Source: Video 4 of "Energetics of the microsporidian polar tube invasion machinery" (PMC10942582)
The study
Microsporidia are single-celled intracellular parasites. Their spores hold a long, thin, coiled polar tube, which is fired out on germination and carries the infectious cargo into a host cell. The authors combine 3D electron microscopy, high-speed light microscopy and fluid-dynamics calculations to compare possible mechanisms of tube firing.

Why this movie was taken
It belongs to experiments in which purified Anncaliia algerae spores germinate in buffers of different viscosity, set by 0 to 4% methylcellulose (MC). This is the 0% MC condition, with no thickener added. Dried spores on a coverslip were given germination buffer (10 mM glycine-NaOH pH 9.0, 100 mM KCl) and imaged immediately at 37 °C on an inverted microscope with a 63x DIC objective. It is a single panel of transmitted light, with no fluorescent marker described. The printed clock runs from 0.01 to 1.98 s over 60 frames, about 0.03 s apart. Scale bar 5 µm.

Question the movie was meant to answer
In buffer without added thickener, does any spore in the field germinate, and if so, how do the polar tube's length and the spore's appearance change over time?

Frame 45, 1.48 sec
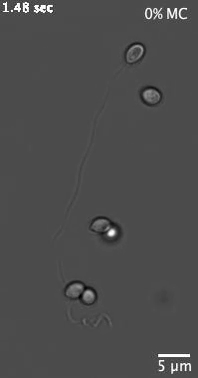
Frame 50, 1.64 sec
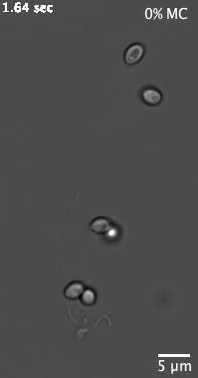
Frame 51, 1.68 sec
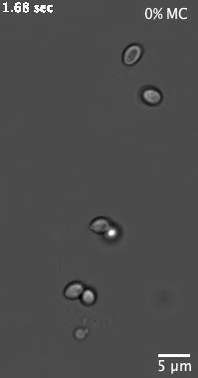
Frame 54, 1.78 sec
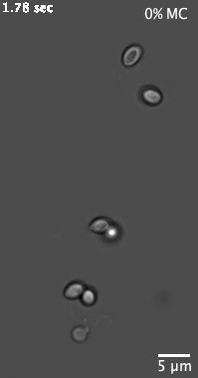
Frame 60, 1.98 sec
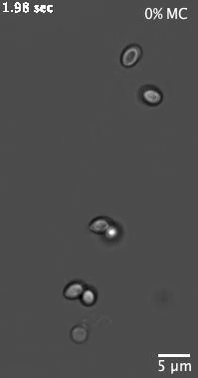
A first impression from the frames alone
Droplet fills so fast that a narrow tube would need millimetre-per-second flow. Seen: a sub-micrometre knob at 1.58 s becomes a roughly 2-2.2 µm droplet by 1.68 s. If spherical, that is about 4-5 fL in 0.1 s. Inference: if all of it passed through the tube, mean flow is about 5-7 mm/s for an assumed 100 nm bore, or about 1.3-1.7 mm/s for 200 nm. Either is well above the ~350 µm/s peak extension speed. For fluid as thin as water in a ~55 µm tube, Poiseuille flow would need about 1 MPa at 100 nm but below 0.1 MPa at 200 nm, and more for real cytoplasm. So the tube may widen for cargo, wall slip may be large, or the droplet may gain much of its volume by water entry at the tip. Bore and viscosity are assumptions, and the droplet may be flattened or defocused.

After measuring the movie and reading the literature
Parasite tube fills its end droplet rapidly
In both filmed firings (2 of 2), a ball about 2 micrometres wide formed at the end of a microsporidian's thin tube in roughly a fifth of a second, which needs fast flow but nothing strange if the tube widens around its cargo, as published electron microscopy of related species shows.

What cannot be tested comes first: these movies give no tube bore, no droplet depth and no composition. The mechanism is therefore inference, and the count is two firings, one in plain buffer and one in 4% methylcellulose.

A microsporidian spore infects by firing a long thin tube and pushing its contents through it. In Video 4 a bright spot appears at the tube tip at frame 42, leaves it at frame 48 and becomes a round droplet. The first reader saw this correctly but dated the growth too early. By area the droplet is about 1.55 µm wide at 1.68 s and 2 µm at 1.78 s, so about 4 fL, if spherical, takes 0.2 s. Flux is 15-20 fL/s at three thresholds, 26 at the steepest stretch. Video 5 shows the same sequence at 24-27 fL/s. So it happened in 2 of 2 firings.

Does this strain physics? A rigid 100 nm tube would need 2-3 mm/s, about half the claimed 5-7. But cargo-filled tubes measured by cryo-EM reach 190 nm in one species and 205 nm in another. There the flow is roughly 0.55-1.3 mm/s and the pressure modest compared with the source's 60-300 atm. This is still two to five times the published nuclear speed, although the final jump was sampled only every 50 ms. The tube-widening answer is already in print, for other species, so the puzzle mostly dissolves.

Evidence against a simple story: after the tube has faded the droplet still grows by 33-39% in 2 of 2 firings, and its nominal final 5-6 fL exceeds the mean spore volume loss of about 3.3 µm³. Water entry, membrane unfolding, residual flow, flattening and defocus all fit. My spore outline showed no shrinkage, but could not test it.

The tube loses contrast during filling in both movies. In Video 5 unfired spores change only 3-12%; in Video 4 they rise 34-53%, so focus drift is real there. Segments do not fade in a clean order, so I withdraw the idea of a measurable emptying front.

The source shows cargo emergence and an abrupt last push, and its summary model explains the push by buckling or bubbles. I found no droplet volume or filling rate in the parts and figures opened. What is new is small: a filling rate for two firings of a known event.

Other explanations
1. Water entry or membrane unfolding at the tip adds more than a quarter of the volume (about 35%; not exclusive). For: +33 to +35% (Video 4, f53-60) and +37 to +39% (Video 5, f64-69) after the tube faded, 2 of 2 firings; nominal final 5-6 fL exceeds the difference of mean spore volumes, about 3.3 µm³ (8.78 to 5.52); N. bombycis sporoplasms enlarge from 1.96 to 2.97 µm. Against: that took minutes; the spore volumes are from fixed, different spores and water may also enter the spore; residual flow through a faded tube is possible.
2. Flattening or defocus inflates the volume (about 35% that it matters two-fold). For: focus drifts in Video 4; droplet brightness falls as area grows. Against: rising radius at every threshold, round outline, same in Video 5 where focus controls are steadier. Not excludable without depth.
3. Droplet already present out of focus (about 5%). Against: continuous spot-to-ball sequence, 2 of 2.
4. Rigid 100 nm bore at 2-3 mm/s, with or without wall slip (about 10%). Not excluded by pressure.
5. Tube fading is only focus or compression (about 30%). For: drift of 34-53% and frozen pixels in Video 4; p4 fades before p2 and p3, against a clean emptying front; the loop's contrast recovers partly later. Against: Video 5 fades with unfired spores changing 3-12%; but its tube also drifts in depth.

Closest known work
Nearest: PMC10931468 (opened): cryo-ET of V. necatrix tubes, 60-190 nm by content, internal diameter nearly doubled and volume quadrupled with cargo. Same: the tube widens for cargo, the reader's main suggestion. Differs: static, other species, no filling rate in the passages read.
PMC10865828 (opened): N. bombycis tubes 80-110 nm empty, 120-205 nm with vesicles; sporoplasm expands at the tip like a bubble and later enlarges over minutes. Differs in species and time scale.
PMC10942582 (opened, source): same abrupt second stage; uses nuclear position and EM spore volume with a fixed 100 nm tube, not droplet volume.
PMC7526891 (opened): A. algerae cargo emerges as a circle; nuclear speed 270 ± 115 µm/s; no droplet rate in the passages read.
PMC10468886 (opened, review): tube 0.1-0.2 µm, elastic to 600 nm.
PMC10381864 (abstract opening only): osmotic water influx into the spore.
Left as new: a droplet filling rate for two A. algerae firings.

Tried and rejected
Emptying front as a flow speed: half-loss order in Video 4 is p1 f49, p2 f50, p3 f50, p4 f49, loop and zigzag f51; in Video 5 f62 then f63. Not a resolved front, so rejected.
Fired-spore shrinkage: the tracker jumped to a neighbour for much of f4-48; usable frames (f1, f49-60) show 7.5 to 7.9 µm², no shrinkage, against the expected loss, but the outline is focus-sensitive and cannot test it.
Video 5 automatic tube trace ran through other spores; replaced by fixed boxes.
Video 5 radii in a check used 30 px; rescaled to 32 px, and redone by the area method, which lowers the final volume from 6.7 to 5.9 fL.
The gradient edge was unstable at f48-50; area used.
Different rates in 0% and 4% MC cannot be compared: 1 firing each.

